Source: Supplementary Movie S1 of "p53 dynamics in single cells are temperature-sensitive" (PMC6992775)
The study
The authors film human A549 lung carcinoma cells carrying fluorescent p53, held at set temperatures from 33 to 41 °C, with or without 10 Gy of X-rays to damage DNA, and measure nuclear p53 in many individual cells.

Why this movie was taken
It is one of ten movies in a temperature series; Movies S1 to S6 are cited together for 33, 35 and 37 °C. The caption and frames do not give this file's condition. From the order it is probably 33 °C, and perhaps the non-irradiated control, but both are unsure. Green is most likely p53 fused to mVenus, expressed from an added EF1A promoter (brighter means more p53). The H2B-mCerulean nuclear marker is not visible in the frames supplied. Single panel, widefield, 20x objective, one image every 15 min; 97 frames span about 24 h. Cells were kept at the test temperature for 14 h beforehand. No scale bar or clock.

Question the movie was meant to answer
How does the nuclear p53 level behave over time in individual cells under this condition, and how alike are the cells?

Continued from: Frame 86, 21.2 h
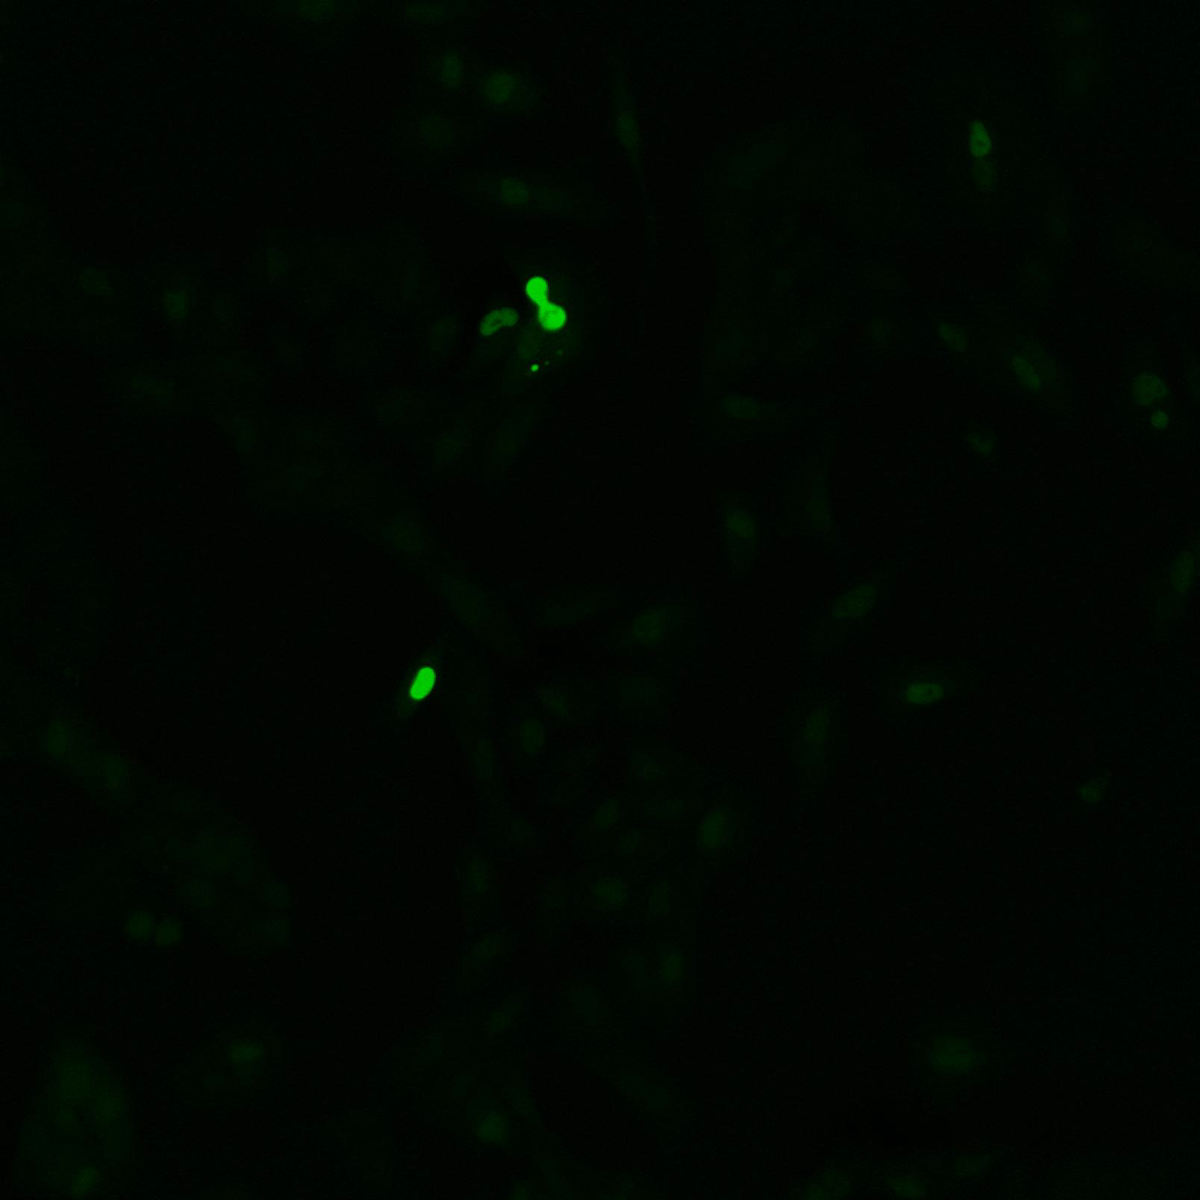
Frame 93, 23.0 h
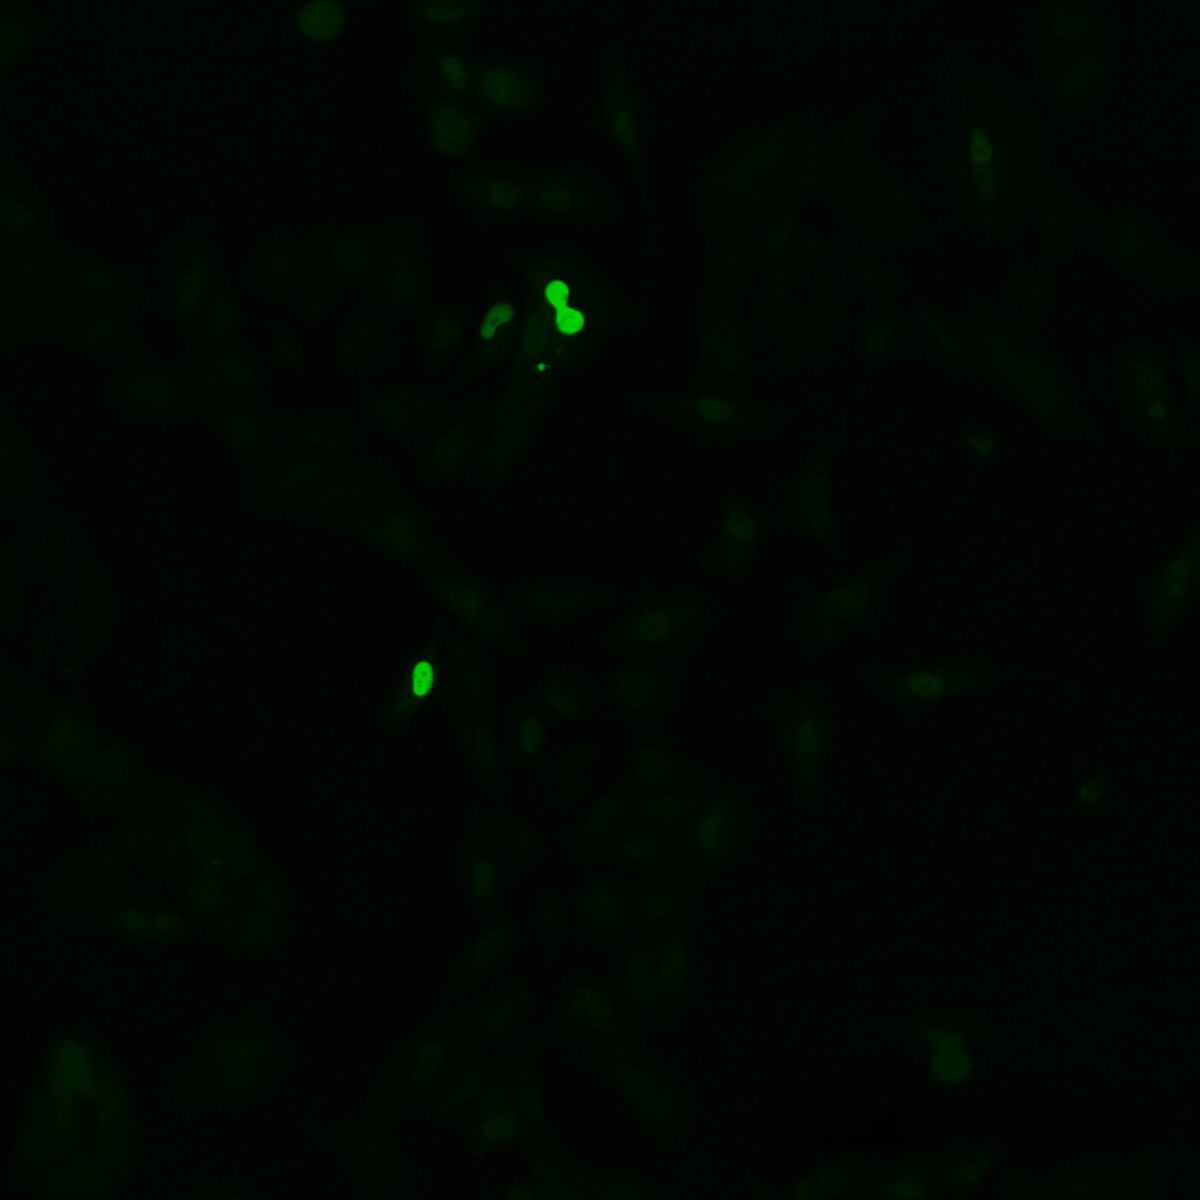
Low-p53 cells are still entering and completing mitosis near the end of the movie. Above the cluster, two cells that were faint at 21.2 h are smooth, evenly filled ovals by 22.5 h and remain unsplit at 23.0 h, so both are probably in mitosis. Just below them, two neighbouring nuclei now look alike because the brighter one has lost p53 while the dim one became clearer; no cell rounds there, so this is not a division. The lower-left colony's round pair flattens and dims, supporting the division suspected earlier. This continued cycling again favours the non-irradiated control.

The brightest nucleus begins to lose p53: from about 22 h its signal slips below the image's ceiling, and dark patches, probably nucleoli, show through. Its area is unchanged and its detail sharper, so flattening or defocus is a poor explanation. The loss is small. The lobed nucleus keeps its neck and stays at the ceiling. The speck-bearing nucleus stays faint while its main speck persists.

The distant pinched nucleus's brighter lobe dims until both are faint and closer in level, a trough near 22.8 h, so the inequality noted earlier is weak evidence for two separate nuclei.

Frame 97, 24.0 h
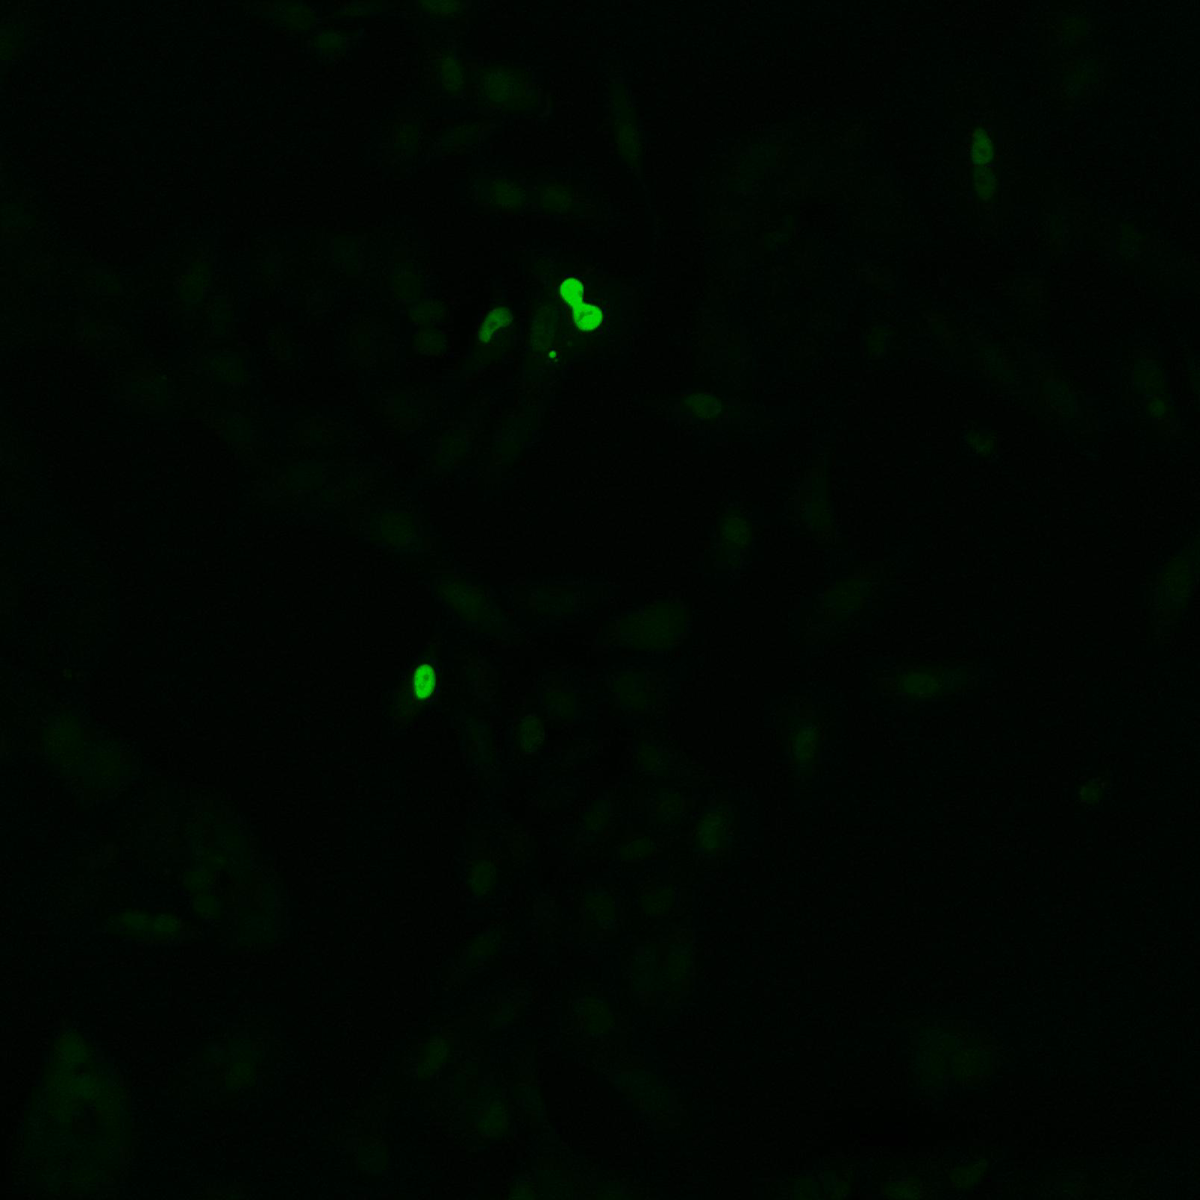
Low-p53 cells keep dividing to the end. Both smooth ovals above the cluster split by 23.2 h, confirming mitosis, as does a cell low in the field; their daughters flatten and dim over the next 15-45 min. Beside the cluster, a cell rounds by 23.2 h, lengthens by 23.8 h and is two bodies by 24.0 h; another, bright and rounded in the lower-left colony from 23.2 h, appears to be splitting at 24.0 h. Beyond the brightest cell, p53 spreads from one distinct nucleus through a wider body at 24.0 h, probably as its envelope breaks down.

The brightest nucleus keeps losing a little p53, though it is still far above most cells, with its probable nucleoli visible. The lobed nucleus keeps its neck and stays at the image's ceiling. The distant pinched nucleus brightens again by about half in both lobes, the start of a fifth rise.

Over 24 h, most cells stay low and keep dividing, two build up sustained high p53, and others pulse, at least two of them repeatedly, each on its own schedule. Spontaneous DNA damage acting on the p53-MDM2 loop could drive the pulses. Widespread cycling favours, without proving, the non-irradiated control; temperature cannot be inferred.

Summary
In these cells, nuclear p53 reflects the balance between EF1A-driven supply and destruction through MDM2 and the proteasome. Most cells stay low for 24 h and keep dividing: they round up, p53 fills the whole cell as the nuclear envelope probably breaks down, and the daughters flatten and dim, usually within 15–45 min. Divisions run from about 2 h to 24 h.

A few cells behave differently, in two ways. Some pulse. The distant pinched nucleus peaks near 1.8, 6.8, 12.2 and 19 h and is rising again at 24 h; its p53 changes about threefold to sixfold between trough and peak while its area stays nearly constant until about 19.5 h. The speck-bearing nucleus starts high, falls, and peaks again near 7.3, 12.5 and 19 h. Several other nuclei rise and fall once. Two cells instead build up sustained p53. One nucleus below the cluster climbs from about 2.5 h, reaches the image's ceiling by about 8 h and slips slightly below it after 22 h. The two-lobed nucleus climbs about tenfold from 5 to 16 h, then also sits at the ceiling; its modest loss of area cannot explain that.

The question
P53 does not behave alike in these cells. Most stay low without a shared rise, a few pulse, and two accumulate p53 for many hours. At least two cells show pulse trains, with peaks about 5–7 h apart, and the pulses are not synchronised across the field: in a pair above the cluster, probably sisters, one nucleus peaks near 15 h and the other near 18 h. Other work describes such spontaneous, asynchronous pulses in unstressed cells, triggered by DNA breaks arising during normal growth (PMC3218058). Two other movies of the series, S2 and S4, show a field-wide rise peaking about 2–3 h, as expected after irradiation; this one and S3 do not. Together with continued division, that favours the non-irradiated control, though the labels are not given. The ceiling hides any swings in the two brightest cells, and small pulses in dim cells could be missed. Temperature effects need labelled conditions and nuclear measurements using H2B.

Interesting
1. The repeatedly pulsing and persistently high-p53 cells were not seen to divide while their neighbours cycled. p53 may be holding them in arrest, or already arrested cells may accumulate damage and p53. The association is clear, but rests on few cells and the cause is unknown. A p21 reporter, EdU labelling and p53 knockdown would test this.

2. The two-lobed nucleus gains p53 for about 11 h and shows a signal-filled neck from about 13–14 h onward. It could be a dumbbell-shaped nucleus left by faulty chromosome segregation, with damage stabilising p53. I am fairly confident of the link, but unsure of its origin. The pinched cell differs: its two bodies pulse closely together, yet dim unequally after 19.5 h, which suggests two nuclei in one cytoplasm. H2B and lamin imaging, γH2AX staining, and bleaching one lobe to see whether the other loses signal would help.

3. The main speck persists for 24 h while the p53 in the nearby nucleus rises and falls. It may be an aggregate or lysosomal material, or merely autofluorescence. Its persistence is clear; its identity is not. Untagged controls, LysoTracker and photobleaching recovery would separate these.

